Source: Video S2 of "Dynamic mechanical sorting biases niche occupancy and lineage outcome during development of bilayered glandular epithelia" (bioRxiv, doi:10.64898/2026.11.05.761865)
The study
The authors culture embryonic mouse mammary, lacrimal, salivary and prostate glands as explants, and grow organoids, then use live imaging and genetic or drug perturbations to ask how the outer (basal) and inner (luminal) epithelial compartments are organised while the gland develops.

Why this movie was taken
It is part of the basic description of the explant cultures, one movie per gland. A lacrimal gland was dissected from an embryo at embryonic day 15 (E15) and cultured with its own mesenchyme at an air-liquid interface. The movie starts after 3 days of culture (E15+3d). It is a single grey-scale transmitted-light (brightfield) view; no fluorescent marker is shown and no treatment is mentioned. Scale bar 50 µm. There is no clock in the frames, and the frame interval and total duration are not stated for this movie. The frames carry no gland label; the identification rests on the file's caption and order.

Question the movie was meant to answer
What happens to the shape and size of the gland epithelium within its surrounding tissue over time in culture?

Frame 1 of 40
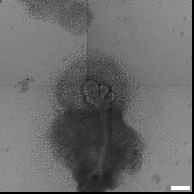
This explant pairs a lacrimal epithelium with its own mesenchyme, the two tissues whose exchange of signals builds the gland. In the mouse embryo, the lacrimal epithelium buds from the conjunctiva at about E13.5–14, extends as a stalk with a bulbous tip, then branches from about E16 (PMC5627580). Work elsewhere shows that mesenchymal FGF10, acting through epithelial FGFR2b, drives this growth (PMC5656309), while clefts in the basement membrane-bound tips divide them into new buds. Basal cells come to line the outside and luminal cells the inside, but unlabelled brightfield cannot tell these layers apart here. The movie asks how far the epithelium enlarges and branches within its stroma.

After three days of culture, the epithelium has already begun to branch. A pale cord, probably the duct, runs through the dense tissue and ends in a cluster of smooth-edged, rounded lobes, nearly 90 µm across in total. The notches between lobes suggest clefting, though overlapping buds could look similar, and a faint step on the outer flank of the largest lobe may be another cleft starting. Grainy cells, probably mesenchyme from the gland's own capsule and partly spreading over the support, surround the tip and give it room to grow into. The dense tissue is thick enough to hide any further buds, and a single frame cannot show whether the lobes are actively growing.

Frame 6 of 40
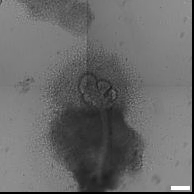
The epithelial tip is growing outward into the mesenchyme, which answers the question the first frame left open. The lobed cluster widens from nearly 90 to about 100 µm, and its largest lobe lengthens, its front advancing roughly 15 µm away from the dense tissue. The middle lobe broadens and advances about 10 µm, and the small side lobe becomes distinct. The faint step on the largest lobe's outer flank sharpens into a shallow dent, about 5 µm deep, so a cleft may be starting there, but no lobe is yet divided. The inner end of the crease between the largest and middle lobes shifts outward by nearly 20 µm, so this crease does not cut deeper: the shared base below it grows or comes to hide it. This interval therefore mostly enlarges existing buds. Proliferation probably supplies the cells, with FGF10 from the mesenchyme a likely driver, but rearrangement or flattening of the buds could also widen their outline.

The surrounding mesenchyme spreads too, its grainy edge moving out by a similar distance and becoming more diffuse, as expected if cells are migrating over the support. The pale cord now joins the lobes more clearly, supporting its reading as the duct. The duct shows no obvious lengthening, so growth is concentrated at the tip.

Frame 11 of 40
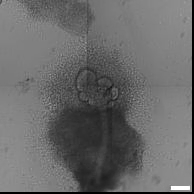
The epithelium turns the shallow dent on the flank of its largest lobe into the boundary of a new bud, about 25 µm across. The dent stays only about 5–8 µm deep through the interval; what changes is the tissue beneath it, which bulges outward by roughly 10 µm and closes its own rounded outline. The bud therefore forms here more by growing out past the dent than by the dent cutting in. A bud rising into focus from beneath could look similar. Irregular contours beside it, next to the dense tissue, may be further buds starting, as may a faint bump below the side lobe.

Meanwhile the cluster widens from about 100 to 110 µm and the leading lobe advances roughly 13 µm, so growth continues while the tip subdivides. In salivary gland, fibronectin assembled in the cleft by actomyosin contraction helps clefts progress (PMC3836695); neither is visible here. The side lobe gains an inner contour, which could be a lumen or overlapping epithelium.

The mesenchyme keeps spreading ahead of the buds, while the duct barely changes.

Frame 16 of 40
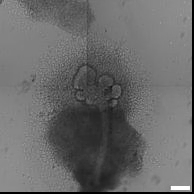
The epithelium is now branching at several places around the tip. The cleft below the leading lobe deepens inward, so the bud it set off last interval persists and separates further, supporting true clefting over a bud merely drifting into focus. The notch between the leading and middle lobes also widens, leaving the middle lobe rounder and more distinct. Beside the duct, a small bud about 15–20 µm across emerges gradually beneath the side lobe, though it could partly be rising from deeper tissue.

Growth continues alongside this subdivision: the cluster widens from about 110 to 125 µm, the side lobe swells, and the leading lobe advances by only about 8 µm. Expansion is therefore shared among buds, probably through proliferation plus cell rearrangement. The side lobe's inner contour fades as it enlarges, which weakens the earlier suggestion of a lumen.

The mesenchyme spreads farther outward and still surrounds every bud, while the duct changes little.

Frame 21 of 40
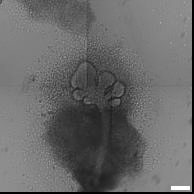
The epithelium is now mainly filling out the buds it has already cut. The cluster widens from about 125 to 140 µm: the leading lobe broadens by roughly 10 µm and advances about as far, while the middle and side lobes also swell. As neighbours grow toward each other, the open notch between the leading and middle lobes narrows to a slit, reversing its earlier widening. The lobes stay separate, probably because basement membrane lines each one and keeps facing epithelia from fusing.

The small bud beside the duct enlarges steadily to about 25 µm, which favours real outgrowth over tissue merely rising into focus. On the opposite side of the duct, a low bulge next to the dense tissue gains its own rounded edge, supporting the earlier suspicion of a further bud. The leading lobe shows no new cleft; the straight line through it is an image-stitching seam.

Proliferation probably supplies this growth, though flattening could contribute. The duct flares more clearly into the cluster but barely lengthens.

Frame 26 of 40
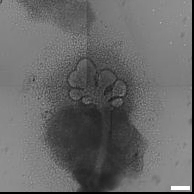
The epithelium resumes dividing its largest bud. The leading lobe, which had broadened without splitting, first flattens along its outer flank, then indents there and deepens into a clear notch between a domed tip and a rounded shoulder. Both sides bulge outward as the notch forms, and it lies away from the stitching seam, so this is probably a real new cleft. The cleft is still shallow, about 8 µm, leaving the two domes broadly joined. In salivary gland, faster growth of the bud's outer cell layers can make the surface buckle this way (PMC5954160); the same may apply here, but neither cells nor matrix are resolved.

Growth continues, with the cluster widening from about 140 to 150 µm. The dark gap behind the side lobe, present since the first frame and probably filled by mesenchyme or matrix, keeps its middle width of about 15 µm but widens at its outer end, so the lobe is set further apart from the middle one there. The small bud beside the duct reaches about 30 µm, and the low bulge opposite rounds up, strengthening its reading as a bud. The duct barely changes, so remodelling stays at the tip.

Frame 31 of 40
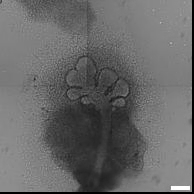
The epithelium is consolidating its new branches, turning buds into lobes on stalks. The notch in the leading lobe deepens from about 8 to 12 µm as the shoulder rounds up and advances about 5 µm, supporting the earlier reading of a true cleft, though the two domes still share a broad base. Below the shoulder, the older cleft also lengthens, but its inner end stays almost in place while the shoulder and the bud beneath grow out past it. The bud thus elongates from a narrower neck mainly by outgrowth around a fixed cleft floor, which matrix may anchor, rather than by the cleft cutting farther in.

Growth continues: the cluster widens by roughly 12–15 µm, with the side lobe lengthening and moving outward. The dark gap behind this lobe stretches outward as a slanting band, still about 15 µm wide at its middle and tapering only at its inner end, so the side and middle lobes remain distinct. Proliferation and cell rearrangement could both contribute.

The bud beside the duct enlarges slightly and a tiny nub appears beneath it, possibly another bud or tissue coming into focus. The opposite bulge and the duct change little.

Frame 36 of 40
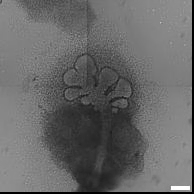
The epithelium keeps expanding while it builds new branches, both at the base of the cluster and inside the leading lobe. The tiny nub beneath the bud beside the duct enlarges steadily to about 15 µm and rounds off, which favours a real new bud over tissue drifting into focus. Its larger neighbour lengthens to about 40 µm and flattens against the side lobe. On the opposite side of the duct, a dark cleft lengthens inward between the low bulge and the elongated bud above it, so the bulge now separates as a bud in its own right. A dark line also begins to enter the leading lobe from the slit it shares with the middle lobe, gradually growing longer and stronger; this may be a third cleft in the leading lobe, or overlapping epithelium.

The cluster widens from about 165 to 177 µm as the shoulder, elongated bud and side lobe each move outward by roughly 6–9 µm. The shoulder's notch persists without clearly deepening, so the leading lobe still grows as two joined domes. The middle lobe changes little, perhaps because its neighbours confine it. Neighbouring lobes press close yet do not fuse, consistent with matrix between them. The duct shows no clear lengthening.

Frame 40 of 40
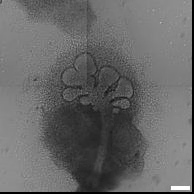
The epithelium ends the movie still growing and dividing its buds. The bud beside the duct lengthens most, from about 40 to 47 µm, with a swollen outer end. The elongated bud on the opposite side rounds at its tip beyond a narrower neck, continuing the shift from bud to stalked lobe. The shoulder bulges outward by about 4 µm and its notch persists, while the tiny nub barely enlarges. The gap between the side and middle lobes now narrows, to roughly 6 µm at its middle, as the two lobes crowd together without fusing.

The dark line entering the leading lobe from the middle-lobe side keeps strengthening and curves around a small rounded piece of tissue. Its gradual, continuous growth favours a new cleft setting off a small bud, although overlapping epithelium could still look similar.

Over the movie, the cluster widens from nearly 90 to about 186 µm, and a few lobes become roughly eight, while the duct barely lengthens. Growth and repeated clefting at the tip therefore build the visible tree within a spreading mesenchyme. Proliferation probably supplies much of the tissue, but brightfield cannot separate it from cell rearrangement or show how the basal and luminal layers contribute.

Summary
The lacrimal epithelium grows as a branching tree inside its own mesenchyme, by enlarging its tip buds and subdividing them. Work elsewhere shows that mesenchymal FGF10 acting through epithelial FGFR2b drives this (PMC5656309). Times are frame numbers because the interval is not stated. At frame 1 (E15+3d), a duct ends in a few lobes spanning nearly 90 µm. By frame 6 these lobes are mainly enlarging, and a faint step on the leading lobe's flank has sharpened into a dent. By frame 11 the tissue beneath the dent has bulged into a bud, and by frames 16–21 small buds emerge on both sides of the duct. From about frame 22 the flattened leading lobe indents, and by frame 31 it has two joined domes, while the older flank bud gains a narrower neck. From about frame 31 a dark line, probably another cleft, enters the leading lobe from the middle-lobe side. By frame 40 about eight lobes span roughly 186 µm. Some clefts lengthen mainly because lobes grow out past a nearly fixed cleft floor. The mesenchyme spreads outward, more slowly after about frame 20, and the duct barely lengthens. Proliferation, the main source of epithelial growth in the embryonic lacrimal gland (PMC5627580), probably supplies the tissue, though rearrangement and flattening may contribute.

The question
The epithelium becomes larger and more lobed within its mesenchyme. The cluster more than doubles in width, through about 90, 110, 140, 165 and 186 µm at frames 1, 11, 21, 31 and 40, while a few lobes become roughly eight. Frames 22–31 show clefting best, and frames 11–40 show small buds enlarging near the duct. Growth is concentrated at the tip. The movie answers clearly for outline size and shape, but only partly for true tissue growth: volume, cell number and rate per hour are not available, absolute sizes rest on the scale bar, the dense tissue may hide buds, and the basal and luminal layers cannot be distinguished.

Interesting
1. The leading lobe clefts repeatedly, whereas the smaller middle lobe never visibly splits. The leading lobe's outline covers about 3,600 µm² just before its shoulder forms; the middle lobe reaches only about 2,400 µm² by the end. Clefting may require a threshold size, or neighbours may confine the middle lobe. The contrast is clear, the cause a guess from one gland, and the leading lobe's first dent was already present when it was much smaller. Measure lobe size at clefting across explants, and remove a neighbour by laser.

2. The fronts facing away from the duct slow while sideways growth does not. The leading lobe advances about 30, 20, 12 and 10 µm over successive intervals between frames 1, 11, 21, 31 and 40, and the middle lobe about 20, 14, 8 and 5 µm, yet the side lobe's outer edge moves a steady 9–13 µm. The mesenchyme's edge on the leading-lobe side slows in step (about 30, 20, 13 and 12 µm). Epithelial advance may depend on fresh mesenchyme ahead of it, FGF10 may become limiting at the far tip, or larger buds may move more slowly, as in FGF-bead assays (PMC6546953). I am fairly sure of the slowing, not of the cause; thickness could affect it. Track volume and EdU in 3D, with FGF10 beads beside or beyond the tip.

3. Small buds arise beside the duct, away from the leading clefts. This could be lateral budding, or clefts hidden in dense tissue. Fixed E18 lacrimal glands show both lateral branches and terminal bifurcations, at seemingly random positions (PMC5627580), so both modes are plausible here. Confidence is low to moderate. Image membrane-labelled epithelium and basement membrane in 3D, tracing each bud's origin.

